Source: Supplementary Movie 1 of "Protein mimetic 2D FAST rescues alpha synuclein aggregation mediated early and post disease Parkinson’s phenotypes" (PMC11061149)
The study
The authors develop small synthetic molecules (oligopyridylamides, including NS132 and NS163) intended to act on aggregation of alpha-synuclein, the protein linked to Parkinson's disease, and test them in vitro, in cultured cells and in C. elegans disease models. One model, strain NL5901, expresses alpha-synuclein fused to YFP in body wall muscle; worm motility is one of the readouts.

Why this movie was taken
It is the healthy reference in a set of motility movies on days 3 and 8 comparing N2, NL5901 and NL5901 treated with 50 µM NS163. It is described as a representative movie of N2 (wild-type Bristol strain) worms on day 3. N2 carries no alpha-synuclein transgene and no ligand treatment is mentioned. Single panel, several dark worms on a blue background; no fluorescent marker is described and the blue is not explained. In the paper, motility was scored separately with an infrared-beam plate reader on worms in liquid medium. Medium, frame interval, duration and scale of this clip are not given.

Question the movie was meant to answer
How do wild-type worms move at day 3, as a reference for the other strain and treatment?

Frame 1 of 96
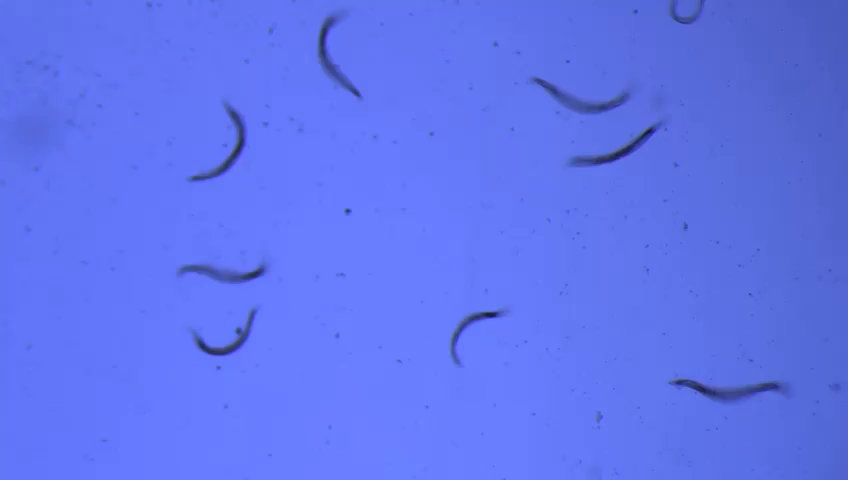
These are wild-type C. elegans, and the system on test is the neuromuscular machinery that bends the body. Body wall muscle runs in dorsal and ventral bands beneath an elastic cuticle. From other work, cholinergic motor neurons excite the muscle on one side while GABAergic neurons relax the opposite side, and proprioceptive feedback carries the bend along the body. In liquid, this circuit typically produces fast, alternating C-shaped bends; on agar, slower S-shaped waves. N2 muscle carries no alpha-synuclein::YFP, so these animals should show how intact muscle and nerve perform at day 3, the reference for judging NL5901 and the effect of NS163.

At this moment muscle tone is clearly asymmetric in most worms: of eight fully visible animals, several hold one smooth arc along nearly the whole body, while at least two take a shallower S shape, and a ninth curls at the field edge. The long single arcs and the differing postures suggest swimmers caught at different, uncoordinated phases of their strokes, probably in liquid. Several heads or tails look smeared while mid-bodies stay sharper, which fits fast-sweeping tips, though tips tilted out of focus would look similar. One frame cannot establish bending rate or vigour; the following frames must show whether these arcs reverse.

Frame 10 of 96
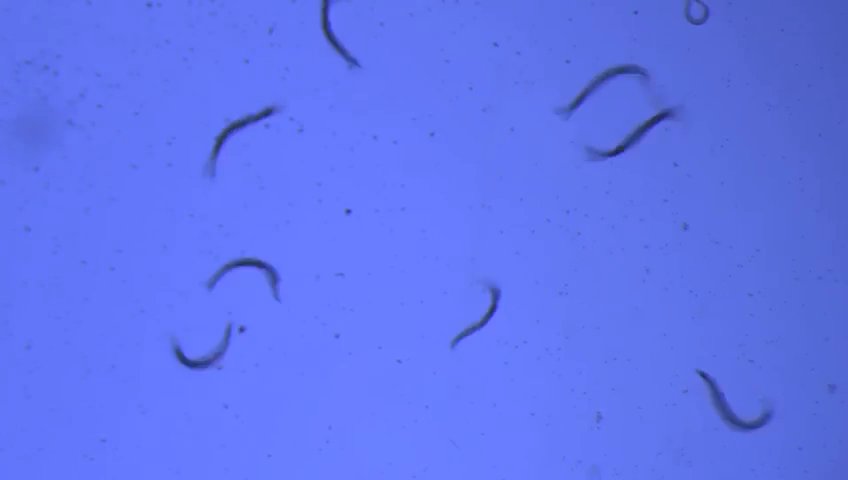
The worms' motor circuits are driving vigorous alternating body bends, and the arcs from the first frame do reverse. All eight dark animals switch the side of contraction, most more than once. The upper left worm goes from a C through a nearly straight body to the opposite arc, returns to its original C by frames 6-7, then reverses again. That is one cycle in about six and a half recording intervals, because every worm jumps about twice as far between frames 4-5 and 9-10 as at other steps, as if one interval were missing there. Apparent flips at those steps are therefore not unusually fast contractions. Long single arcs, blurred tips and little net travel support swimming in liquid, with dorsal and ventral muscle probably contracting in antiphase.

The lower right worm instead bends its right end round until its ends nearly meet and holds that loop for about three frames. It then throws the same end out the other way and passes through an S into the start of a deep U on its opposite side. It is alternating too, but more slowly and deeply than its neighbours, so this may be a slow stroke or part of a reorientation.

The slim, pale form at the top edge stays looped throughout, so whether it is a live worm cannot be judged yet.

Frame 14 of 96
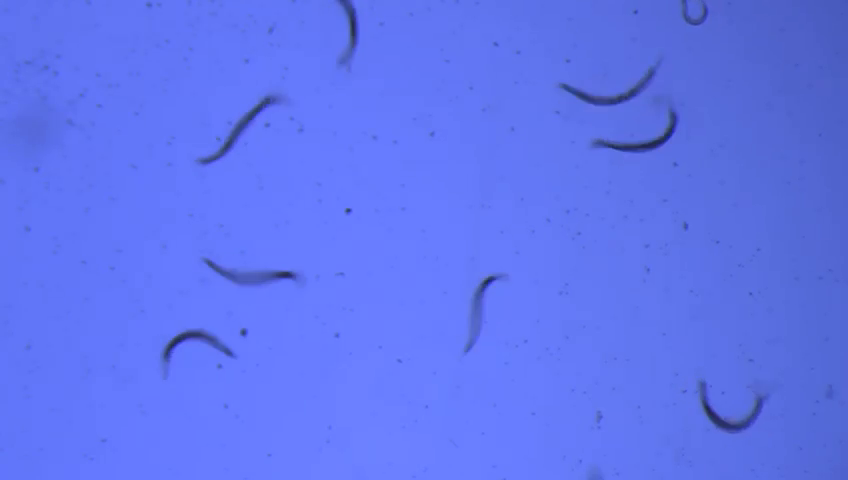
The worms' motor circuits are passing each bend along the body, rather than switching one whole side on at once. In the lowest left worm, the left end flips first, the body passes through an S while the opposite end keeps its old curl, and by frame 14 the whole arc has reversed. Its neighbour above shows the same sequence from its right end. The S shapes are therefore probably mid-stroke stages, with opposite muscle bands dominating at different body levels. If these worms are swimming forward, the leading end is the head and proprioceptive coupling probably recruits muscle toward the tail.

Reversals take about three or four frames, which fits the earlier cycle of about six and a half intervals. The upper right pair beats nearly in phase, but one stroke cannot distinguish coupling from coincidence.

The lower right worm holds a deep U for about four frames, opening only slightly, on the side opposite its earlier loop. Deep bends on both sides, each held, fit slow alternation better than a turn made to one side only.

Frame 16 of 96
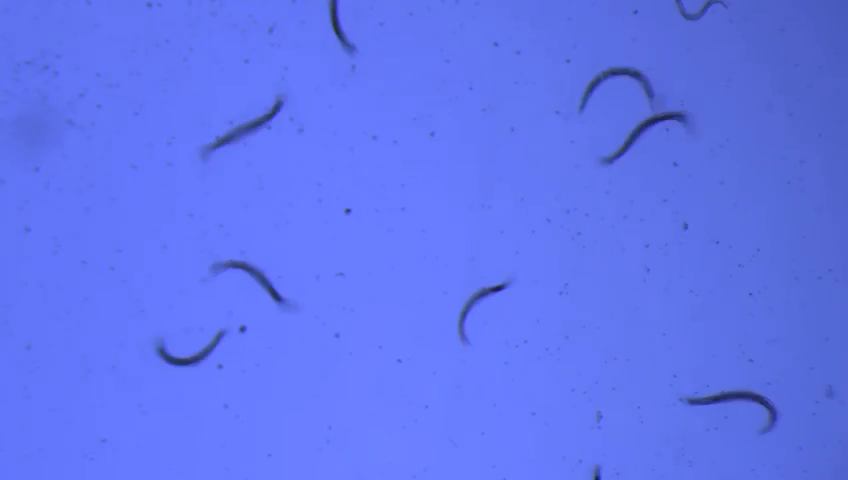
The worms' motor circuits carry whole-body reversals at the same pace as before. The lowest left worm goes from an arch through a shallow S to the opposite arc, and the upper worm of the upper right pair turns its U into an arch, between frames 14 and 16. Every worm jumps about twice as far at the 14-15 step, so this takes about three recording intervals, matching the earlier half-strokes rather than beating them.

The lower right worm releases its deep U, flattens across that long step, then hooks its right end the opposite way. Its prolonged contraction probably ended as bending handed over to the opposing muscle, starting at that end, as in its previous reversal.

The upper right pair falls out of step: the upper worm holds a full arch while its neighbour is still S-shaped, favouring independent rhythms.

The thin, pale form at the top edge uncurls into a wave, so it is probably a live, slimmer worm, perhaps a larva, rather than debris or cuticle.

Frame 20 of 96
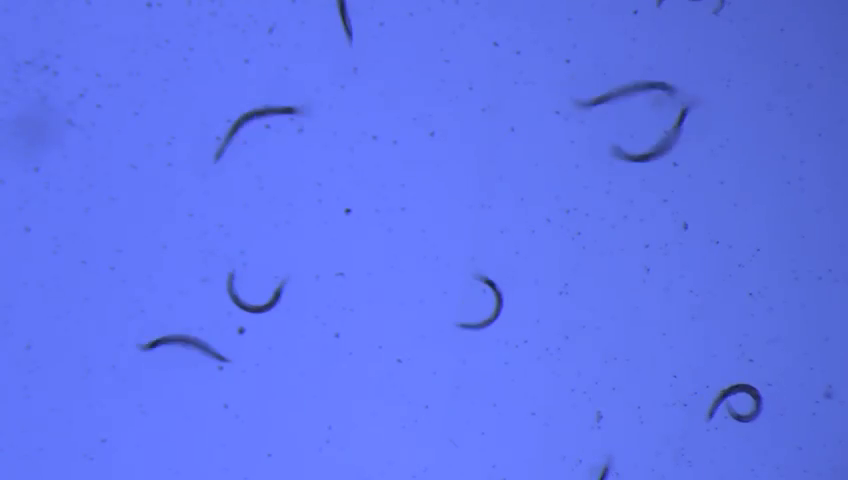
The worms' motor circuits keep launching strokes from the same end of the body. In the lowest left worm the left end flips out first while the rest stays curled, and in its neighbour the new bend builds from the right end, just as in earlier strokes. The middle worm likewise hooks its upper end before the rest follows. A consistent leading end supports forward swimming with the head in front, though head identity is not directly visible.

The lowest left worm deepens its U for about two frames, then reverses across the longer 19-20 step, a half-stroke of about three intervals. The upper worm of the upper right pair goes from arch to U and is swinging back toward an arch by frame 20, so it stays close to the same cycle length. Its neighbour trails behind, again favouring independent rhythms.

The lower right worm tightens into an almost closed loop on the same side as its first loop and opposite its intervening U. Deep bends on alternating sides fit slow, exaggerated strokes better than an omega turn: in crawling worms, omega turns and the deeper delta turns both bend ventrally [PMC5030097]. Body rolling could also swap the side.

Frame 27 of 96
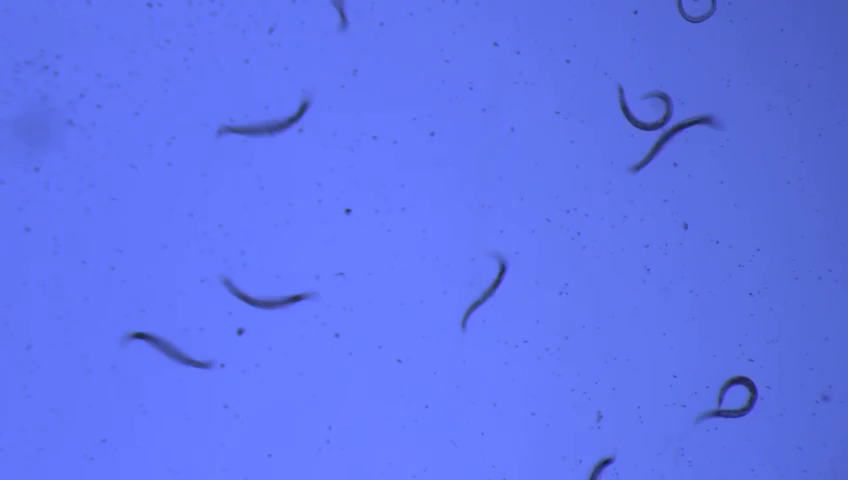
Most of these worms' motor circuits keep a steady swimming rhythm, while at least one animal stays locked in a coil. The upper left worm goes from arch to U and back to an arch in five frames, or six intervals counting the longer 24-25 step, then bends toward another U by frame 27. The lower worm of the upper right pair keeps a similar pace.

The lowest left worm and the one above it insert what is probably a bend out of the focal plane. Both flatten at frames 23-24 while their projected bodies shorten by almost 20% and darken, then swing into ordinary U bends by frame 26; the upper left worm never shortens this much while passing through straight. Elsewhere, some wild-type swimmers intersperse dorsoventral bends with left-right ones, called conducting [PMC12593005], which this resembles.

The lower right worm holds a one-sided loop throughout, tightening to a ring before its ends cross and one pokes free. Because this outlasts a full cycle in its neighbours, prolonged contraction or delayed switching to the opposing muscle is more likely than an ordinary stroke; a turn remains possible.

The upper worm of the pair also curls its right end inward for about three frames, beside its neighbour. Contact might have triggered this, but spontaneous turning is equally plausible.

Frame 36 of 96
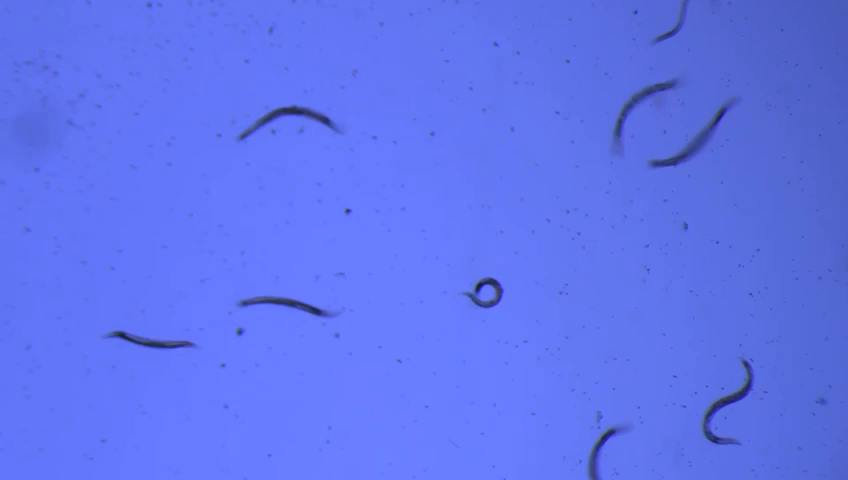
The motor circuits can leave swimming for a coil and return to it, and different worms do this at different times. The middle worm, which had been stroking, hooks its upper end, usually the leading one, and winds into a tight ring over about eight frames. Bending probably keeps building on one side before the opposing muscle takes over. It touches no visible neighbour, which weakens contact as a necessary trigger for the upper right worm's earlier curl. That worm has now reopened through a U and an S into an arch on its other side.

The lower right worm also unwinds, into an S that lasts several frames. A counter-bend deepens at its lower end while the old loop shrinks toward the other, so alternation resumes, but more slowly than a swim stroke.

The upper left worm and the lower worm of the pair keep cycling in roughly five to six frames, so the coils look like individual events rather than a shared decline. The worm above the lowest left one instead lies nearly straight between U bends at frames 27 and 33, its projected body about 15% shorter at frame 29, so another out-of-plane bend probably replaces the missing arch. The lowest left worm strokes, then flattens by frame 36. The slim worm at the top edge uncurls too.

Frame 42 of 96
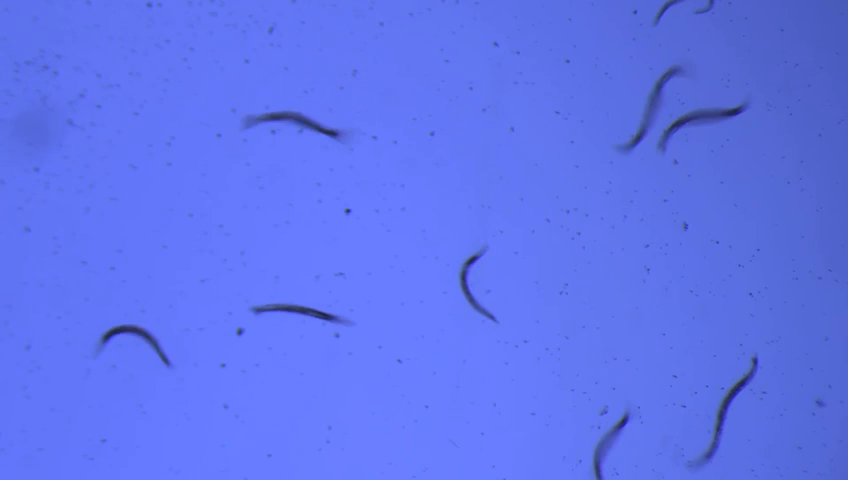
The middle worm's motor circuit breaks out of its coil by bending the opposite way, starting at the upper end that led the coil. That end springs free and hooks outward while the old curl survives at the other end; within about five frames the ring has become a C on the other side. Opposing muscle was therefore quickly available, so the coil looks like delayed switching rather than a failure to contract or relax.

The lower right worm holds its S for about four frames, then opens its lower bend into a nearly straight, shallow wave, so its recovery is slower.

The upper left worm and the one at the bottom edge complete an arc-to-arc cycle in about five frames. The lowest left worm stays nearly straight from frame 36 to 38, but its projected body shortens by almost 20% and darkens at frame 37, as it did at frames 23-24. Its quiet spell is therefore probably another bend out of the focal plane, after which it bends into a U and reverses. The worm above it also looks shorter as it arches at frames 40-41. The lower worm of the pair lies almost straight for about three frames at close to full length before arching, so in that animal a brief pause remains possible.

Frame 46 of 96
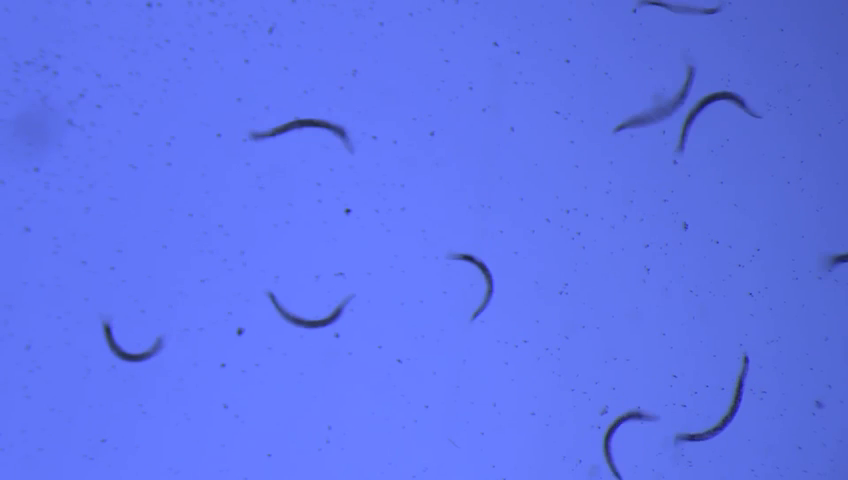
The middle worm's motor circuit is back to alternating strokes: four frames after opening from its coil, its upper end hooks over, the body passes through near-straight, and the C has reversed. The nearly straight worm above the lowest left one likewise arches and then swings into a full U, again led by its right end. Strong bending straight after a flattened spell argues against muscle weakness or fatigue and fits a worm that had been bending out of plane.

The upper left worm, the lower worm of the upper right pair and the bottom-edge worm each return to the arch they held at frame 41 by about frame 46. With the longer 44-45 step this is about six intervals, so the rhythm has not changed. The pair bends in opposite directions at mid-interval, further evidence for independent rhythms.

The lower right worm finishes a slow reversal: a bend from its lower end spreads until the body is one arc, opposite to the lower bend it had held in its S. The slim worm flips its curvature, so it is actively bending too.

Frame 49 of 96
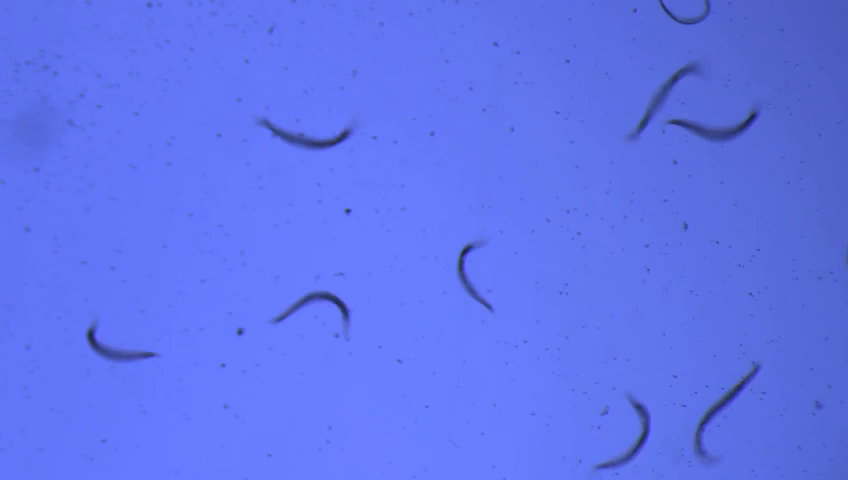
The worms' motor circuits send new bends from each animal's usual leading end in several worms at once. The worm above the lowest left one shows the order best: its right end flips out of the U, the body becomes an S, and the bend reaches the left end to complete the arch. The middle and bottom-edge worms reverse the same way from their upper ends. These half-strokes take three evenly spaced intervals, as a cycle of about six intervals predicts.

The lowest left worm flattens as its left end swings outward, but that end hooks back and the U re-forms on the same side. The counter-bend probably died before recruiting the rest of the body, though an out-of-plane bend like its earlier ones could be missed.

The lower right worm now starts a counter-bend at its lower end, but after three frames its upper body has barely followed. Its bending order resembles that of the swimmers, so its slowness probably reflects a slower drive rather than a different movement.

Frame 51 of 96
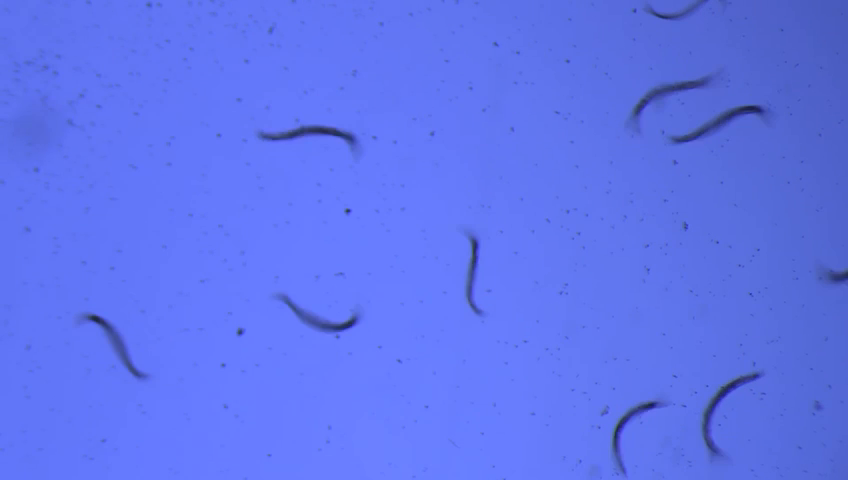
The lower right worm's motor circuit carries its delayed counter-bend through the body: the bend held at its lower end becomes a full C by frame 50, and that end then begins to open again. Every worm jumps about twice as far at the 49-50 step, so this is not evidence of unusually fast bending. Counted from its previous arc at frames 45-46, the whole reversal took about five frames, slower than its neighbours but complete and deep.

The lowest left worm also recovers from its aborted stroke. Its left end swings out again, and this time the counter-bend continues into an S, so the earlier failure was brief.

The worm above it and the bottom-edge worm reverse whole arcs by frame 51, about three intervals, the former with its mid-body smeared by the sweep. The upper left and middle worms and the lower worm of the upper right pair are caught mid-switch, their usual leading ends already bent the new way while the opposite ends keep the old curve. This again fits staggered recruitment of opposing muscle along the body.

Another dark worm pushes one end in at the right edge, too little to judge its stroke.

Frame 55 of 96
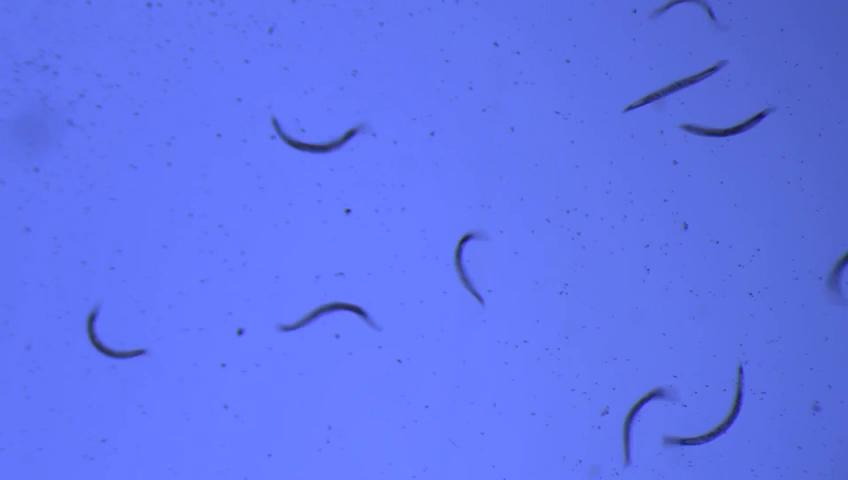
The motor circuits keep alternating at a common pace in several worms that are not in contact. The upper left worm, the lowest left worm and the lower worm of the upper right pair reach an arch at frames 52-53 and stand in the opposite arc by frame 55, about three intervals later with the longer 54-55 step. The lowest left worm's earlier counter-bend therefore completed. Its neighbour's right end again leaves the U first, with the new bend mostly through the body by frame 55. The bottom-edge worm goes from C to C in four frames, about five intervals.

The lower right worm carries a counter-bend from its lower end into a complete opposite arc within four frames. That is slower than its neighbours but without the previous hold, which argues against lasting weakness.

The upper worm of the pair stops stroking in the image plane: its body lies straight and about 15% shorter in projection at frames 53-54 while its right end makes a small sharp hook, then straightens. This is probably a bend out of the focal plane centred on the leading end. In wild-type conducting swimmers, left-right bends are likewise strongest at the head and form no C [PMC12593005].

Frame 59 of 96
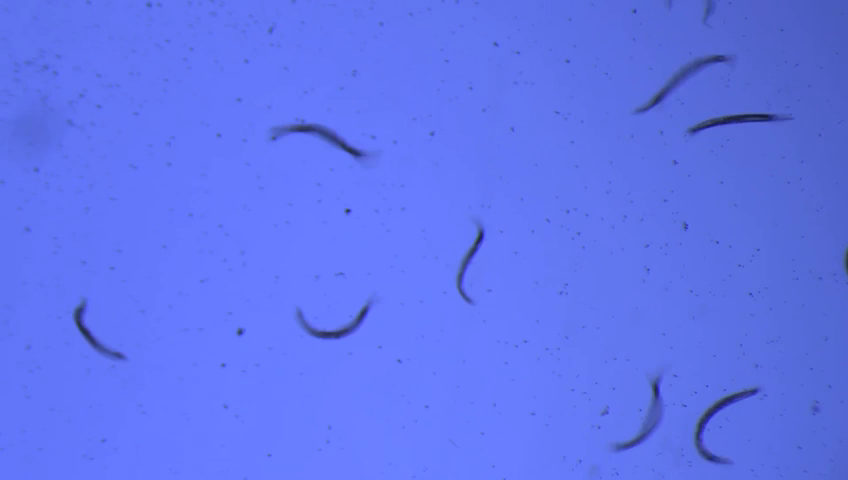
The lower right worm's motor circuit has returned to alternating strokes, at a slower tempo than its neighbours. A counter-bend starts at its lower end, passes through an S and becomes a full opposite C in four frames, matching its previous reversal. Two unhurried but deep strokes in a row argue against weak muscle. They also mean temporary delay does not explain all its slowness: its rhythm itself is probably slower, near eight frames or ten recording intervals per cycle, against about six for steady neighbours.

The bottom-edge worm and the one above the lowest left worm reverse within two frames, mid-bodies smeared by the sweep. The middle worm holds its C for about two frames before its upper end releases.

The lowest left worm straightens, then bends shallowly back to the same side while its projected body shortens by about 10% at frame 59, so an out-of-plane bend probably takes the place of a stroke. The upper worm of the upper right pair is shorter still at frames 56-57, by up to about 20%, then lengthens again as its right-end bend spreads into the body. Its neighbour also stays shallow and shortens at frame 58. These spells are therefore probably bends made in another plane, not lost drive.

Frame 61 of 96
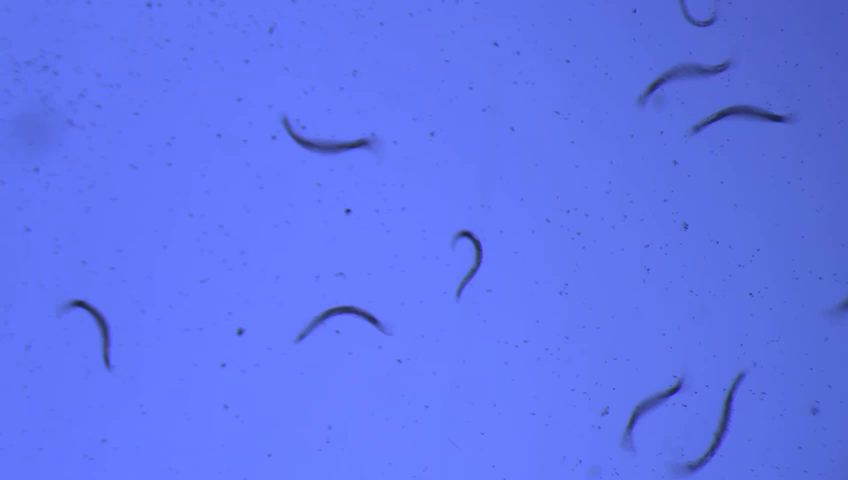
The worms' motor circuits are again running full alternating strokes, including in two animals that had flattened. The lowest left worm swings its upper end outward, passes through an S and reaches the opposite arc by frame 61, about three intervals with the longer 59-60 step, so its interruption was brief. The upper worm of the upper right pair builds its right-end bend into a whole-body arch, then turns that end the other way while its mid-body smears with the sweep. Deep in-plane bending so soon after its shortened, straight posture argues against lost muscle capacity and fits a return from out-of-plane bending.

The worm to the right of the lowest left one goes from U to arch over the same steps, right end first. The bottom-edge worm reverses across the long step and is already releasing its new arc.

The lower right worm unbends from its C into a shallow S, its lower end leading; this half-finished reversal fits its slower, roughly eight-frame rhythm. The middle worm's upper end hooks progressively deeper while its other end stays straighter, which could be an ordinary stroke or the start of another coil.

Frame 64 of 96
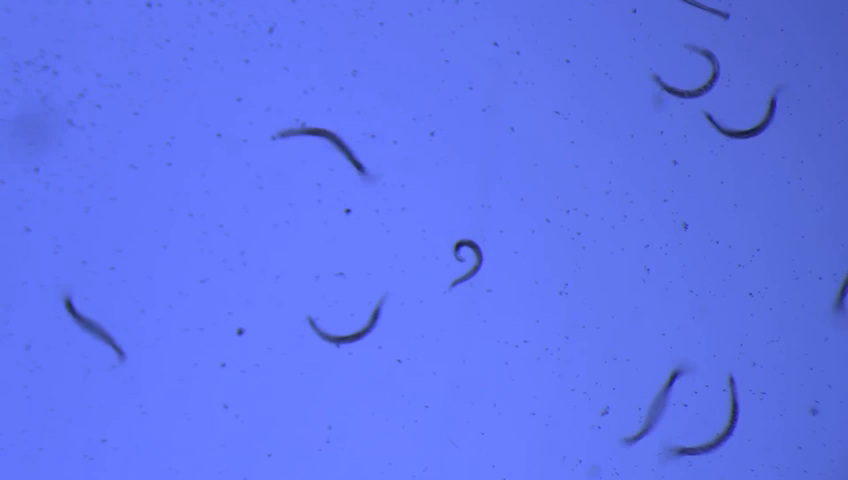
The middle worm's motor circuit is drifting into a second coil. Its upper, usually leading end keeps curling the same way for three frames until it forms a hook closing on itself, while the other end stays nearly straight. Bending is therefore building locally without either reversing or spreading through the whole body, probably because switching to the opposing muscle is delayed at that end. No neighbour touches it, again making contact an unnecessary trigger.

The upper worm of the upper right pair has fully recovered: its right-end bend spreads from an arch through an S into a deep C. Its neighbour makes the same switch nearly in step, but given their earlier opposite phases, this is probably coincidence.

The upper left worm and the bottom-edge worm reverse within two frames, right and upper ends first respectively. The lowest left worm deepens its arc, then swings its upper end out into a shallow S. The lower right worm completes its opposite C four frames after the last, a third stroke consistent with its roughly eight-frame cycle.

